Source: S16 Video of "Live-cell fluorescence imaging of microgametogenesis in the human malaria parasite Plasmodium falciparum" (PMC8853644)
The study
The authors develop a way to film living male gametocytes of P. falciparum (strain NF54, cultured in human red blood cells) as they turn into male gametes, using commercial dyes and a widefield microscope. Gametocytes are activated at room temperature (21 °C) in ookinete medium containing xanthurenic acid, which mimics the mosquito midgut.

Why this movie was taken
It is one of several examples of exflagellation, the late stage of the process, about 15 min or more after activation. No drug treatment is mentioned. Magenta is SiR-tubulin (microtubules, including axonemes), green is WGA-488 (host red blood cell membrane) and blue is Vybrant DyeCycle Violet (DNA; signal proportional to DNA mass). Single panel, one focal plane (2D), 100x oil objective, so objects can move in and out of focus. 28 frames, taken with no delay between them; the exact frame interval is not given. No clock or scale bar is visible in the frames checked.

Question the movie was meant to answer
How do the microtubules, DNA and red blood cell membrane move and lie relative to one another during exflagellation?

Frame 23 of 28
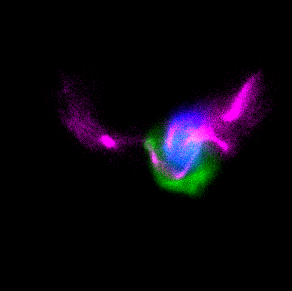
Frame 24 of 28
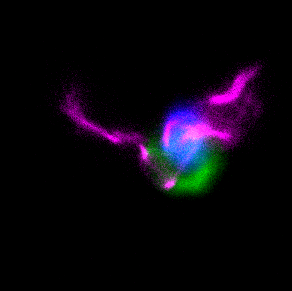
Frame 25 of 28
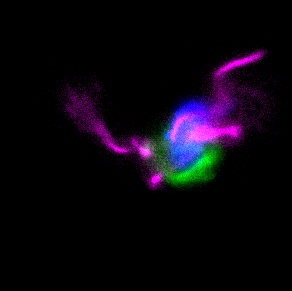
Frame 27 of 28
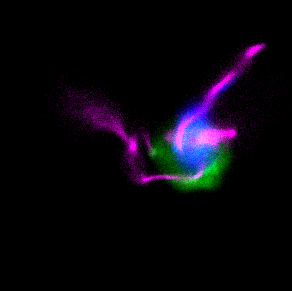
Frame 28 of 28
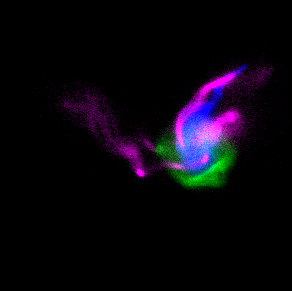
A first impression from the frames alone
The emerging DNA strand stays on one side of its axoneme and takes a separate, straighter path out of the body. Seen: in frame 26 faint DNA lies beside the S-bend, in frame 27 a DNA strand runs along one side of the straightened shaft, and in frame 28 a thick DNA taper leaves the main mass as a chord while the axoneme curves along the body's edge. The two meet only farther out, leaving a slit. DNA stays on the same side through quite different axoneme shapes. Known: earlier work in P. berghei describes a slender nucleus coiled around the axoneme. Inference: DNA may be held to the axoneme at a forward site and towed under tension, with the trailing nucleus still unattached and not coiled. Alternatives: a fixed channel misalignment, or movement between dye exposures. Exposure lag should follow the direction of beating, so a constant side fits it less well.

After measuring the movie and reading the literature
DNA beside the beating tail: partly exposure lag
As a malaria male gamete leaves its parent cell, its DNA appears beside its tail rather than along it; in one of three frames the gap clearly fits the two colours being photographed at different moments, and in the other two its cause stays open.

A Plasmodium male gamete leaves its parent as a beating flagellum that draws out a haploid genome. The first reader saw DNA on one side of an emerging axoneme in frames 26-28, taking a straighter path and leaving a slit in frame 28, and proposed a forward attachment towed under tension with an uncoiled trailing nucleus.

The appearance is confirmed, in three of three frames of one flagellum. The movie adds tubulin into blue, so DNA was recovered as blue minus red and is unreadable where both clip. DNA lies 10-14 pixels to the right in frame 26, 3-9 in frame 27 and 0-13 in frame 28.

The cause is not established. Colours were switched by a triggered LED, but exposure order and timing for this movie are undocumented, and bead registration or simultaneous imaging is unavailable. I tested whether DNA matches an earlier axoneme position. Frame 28 agrees: all 11 rows lie nearer the frame-27 axoneme, offset follows displacement (r=0.90), and the DNA tip has almost no tubulin in its own frame. Even so, none of those rows lies between the two positions. Frame 27 agrees in side in 11 of 11 rows, but its offset runs against displacement (r=-0.63) and looks constant. Frame 26 disagrees: 0 of 11 rows are on the predicted side. Pooling frames 27 and 28 gives no lag slope. An undersampled beat or a defocused second flagellum might explain frame 26; neither is demonstrated. I therefore put exposure lag as main cause at about 50%, the likeliest single reading, down from 75% in my first draft.

A real DNA cone at the neck remains possible. S17, in three dimensions, shows a taper meeting flagellar bases, and the paper's Figs 1A and 5A draw the nuclear outline reaching into the bud. A fixed misalignment of a few pixels is also possible, although no single shift fits and S15 has small offsets of opposite sign. None of the three other movies opened shows a constant wide gap. Gaps above a micrometre (scale inferred) seem too wide for one thin gamete; that is inference.

Attachment, tension and lack of coiling are untested, and coiling is below resolution. The nearest paper opened, on P. berghei, shows the nucleus coiled round the axoneme before emergence; genome dragging by the basal body is already described. The source paper states that axonemes carry a genome but does not report this offset. What is left as new is one ambiguous neck slit in one frame.

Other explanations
1. Real neck geometry: a DNA cone from the nucleus meets a peripheral axoneme farther out (about 25% as main cause). For: S17, 3D, shows a taper converging with flagellar bases; the paper's Figs 1A and 5A draw the nuclear outline extending into the bud; frame 27 has a steady offset; a 2-6 px gap remains in frame 28 even from the previous axoneme. Against: does not explain a tip lacking tubulin, or 14 px outside the body in frame 26.
2. Fixed misalignment (about 10%). For: the 8-9 px constant in frame 27. Against: offset spans about 0-14 px in S16 and is -1 to -4 px in S15; no one shift fits frames 26-28. A few px cannot be excluded.
3. DNA of another or defocused flagellum, mainly frame 26 (about 10%). For: a diffuse tubulin fan lies there, and frame-24 tubulin overlaps this DNA best (153 against 25). Not testable in one plane.
4. Forward attachment, towing under tension, uncoiled trailing nucleus (about 5%). Untested: no attachment, tension or coiling measurement; coiling is below resolution.
Clipping is a contributor to gap width, not a full explanation.

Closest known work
Nearest: PMC10719364 (opened), P. berghei volume EM: nucleus tightly coiled round the axoneme, starting before emergence. Same stage; fixed and nanometre scale, and does not support an uncoiled trailing nucleus.
PMC8789139 (opened, passages): basal body drags the haploid genome; DNA runs along the axoneme in P. berghei. The towing idea is already known.
PMC12222016 (opened, passages): DNA localises to budding flagella in P. berghei.
PMC10470552 (opened, passages): P. falciparum EB1 and nuclear partitioning.
PMC8853644 (source, opened).
Left as new: only an apparent live side-offset and neck slit in one P. falciparum flagellum, largely confounded by exposure timing.

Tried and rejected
- My first draft said lag predicts the right side in all 3 frames. The side test gave 0/11, 11/11 and 11/11 rows for frames 26, 27, 28, so that was withdrawn and the lag probability cut from 75% to 50%.
- One lag for frames 27+28: pooled slope -0.05, constant 8.2 px; rejected.
- One fixed shift: best (x,y) 11,8; 4,4; 15,-8 for frames 26, 27, 28, with 26 and 28 at search limits; not supported.
- S15 as lag support: all 6 DNA positions lie between previous and current row peaks, but r=0.63 with n=6 and some previous peaks may be another axoneme; weak.
- Beat undersampling: step 1-4 mean correlations 0.52, 0.44, 0.39, 0.29; large change between frames, but no beat period established.
- Frame 25 gave no DNA pixels in the overlap window and was not quantified.

